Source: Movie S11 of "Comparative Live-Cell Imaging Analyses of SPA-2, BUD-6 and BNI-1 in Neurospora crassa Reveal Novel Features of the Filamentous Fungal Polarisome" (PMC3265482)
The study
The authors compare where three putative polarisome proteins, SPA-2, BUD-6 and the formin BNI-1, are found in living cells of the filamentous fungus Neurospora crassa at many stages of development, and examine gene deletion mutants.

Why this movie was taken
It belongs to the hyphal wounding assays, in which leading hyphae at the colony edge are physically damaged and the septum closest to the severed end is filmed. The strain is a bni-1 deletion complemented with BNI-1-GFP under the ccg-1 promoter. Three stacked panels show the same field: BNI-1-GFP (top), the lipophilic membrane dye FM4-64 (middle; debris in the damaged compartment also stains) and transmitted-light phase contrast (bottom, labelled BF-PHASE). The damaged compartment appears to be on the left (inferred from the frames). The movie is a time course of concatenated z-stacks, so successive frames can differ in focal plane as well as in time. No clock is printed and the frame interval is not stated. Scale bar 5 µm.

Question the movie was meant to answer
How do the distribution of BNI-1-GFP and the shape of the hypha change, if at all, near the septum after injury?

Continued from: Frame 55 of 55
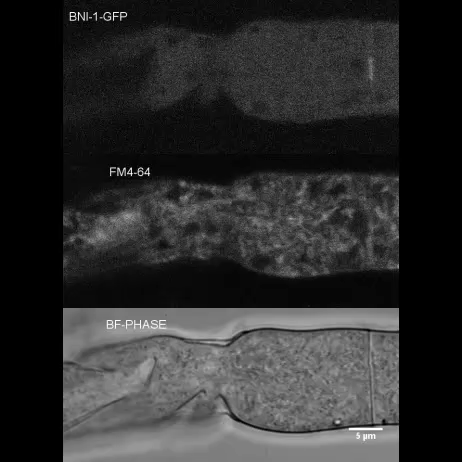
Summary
The surviving compartment, already sealed, stays turgid, then regrows through the dead one. No clock is printed, so times are frame numbers; the film steps through about nine z-stacks, with every fourth frame a repeat. In frames 1-15 the closed septum bows toward the dead side. Diffuse cytosolic BNI-1 is joined by a small patch at the septal centre (clear at 5, 11 and 17), which recurs in each of the first three passes and so probably moves in and out of focus. The crest becomes pointed by 17-19. By 20, paired BNI-1 spots lie about 20 µm behind the septum. They close from 12.5 to 4 µm by 29-30, without rebounding at new passes, and form a central bar by 31 as a new cross-wall forms.

Meanwhile a BNI-1-rich bulge stands out by 23, extends by 28 and is a tube with an apical cap by 32. A second BNI-1 crescent marks its other shoulder at 31, becomes a lobe at 33 and a capped tip by 40. A small bump at the neck (33) probably becomes the third lobe (39-40). Two hyphae and this probably stalled lobe share the survivor's cytoplasm at 55. BNI-1 probably builds actin for secretion and septation, with turgor driving expansion; neither was measured.

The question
The movie answers partly: both BNI-1-GFP and hyphal shape change. The bowed septum (1-15) gives way to a cone (17-19), a bulge (23-28), then tubes within the dead hypha (32-55). BNI-1 gathers at active growth sites (28, 31, 32, 40, 44), and as narrowing paired spots, then a bar, at a new septum (20-55).

The shape change and new septum are clear. Recruitment to the wounded septum is not: its patch is as bright in the first pass as later, so its arrival was not filmed, and it lies beside heavily stained debris. The outgrowth does emerge where it sat, and companion movies show BUD-6 and SPA-2 at the plugged septum before regrowth. Changing planes and unknown intervals prevent growth rates. This is one hypha, with no uninjured control or BNI-1-free strain, so a requirement for BNI-1 is untested.

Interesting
First, the survivor builds a second septum while regrowing. This could be a backup seal, or ordinary septation coinciding with injury. The septum is certain; a wound response is a guess. The companion BUD-6 regrowth movie shows no new cross-wall in roughly 60 µm of survivor, so regrowth does not always bring one. Compare septum timing and position in many wounded and intact hyphae, with an actin marker.

Second, BNI-1 stays as a 4-5 µm bar on the apparently finished septum (40-55). It splits around a dimmer centre in some middle planes (47, 52), so it is probably a collar around the pore rather than a solid disc. In undamaged Neurospora the formin ring ends on the innermost third of the septum and then disappears (PMC4011870), with ingrowth taking about 5.5 minutes. Here the bar outlasts the visible closure by about twice as many frames. It might maintain actin for pore control, or septum completion may be slow after wounding. Use fixed-interval 3D imaging and photobleaching, then remove BNI-1 acutely and measure flow through the pore.

Third, the living neck at the old septum widens from about 5 µm at 24 to 7 µm by 33 and 7.5-8 µm at 44-55, while the dark pore spot stays at its edge beside a remaining stub of wall. The survivor may digest or tear septal wall rather than squeeze through the pore. I am fairly sure of the widening, which holds across several passes, but not of its mechanism. Test with a chitin stain, serial-section electron microscopy and chitinase mutants.

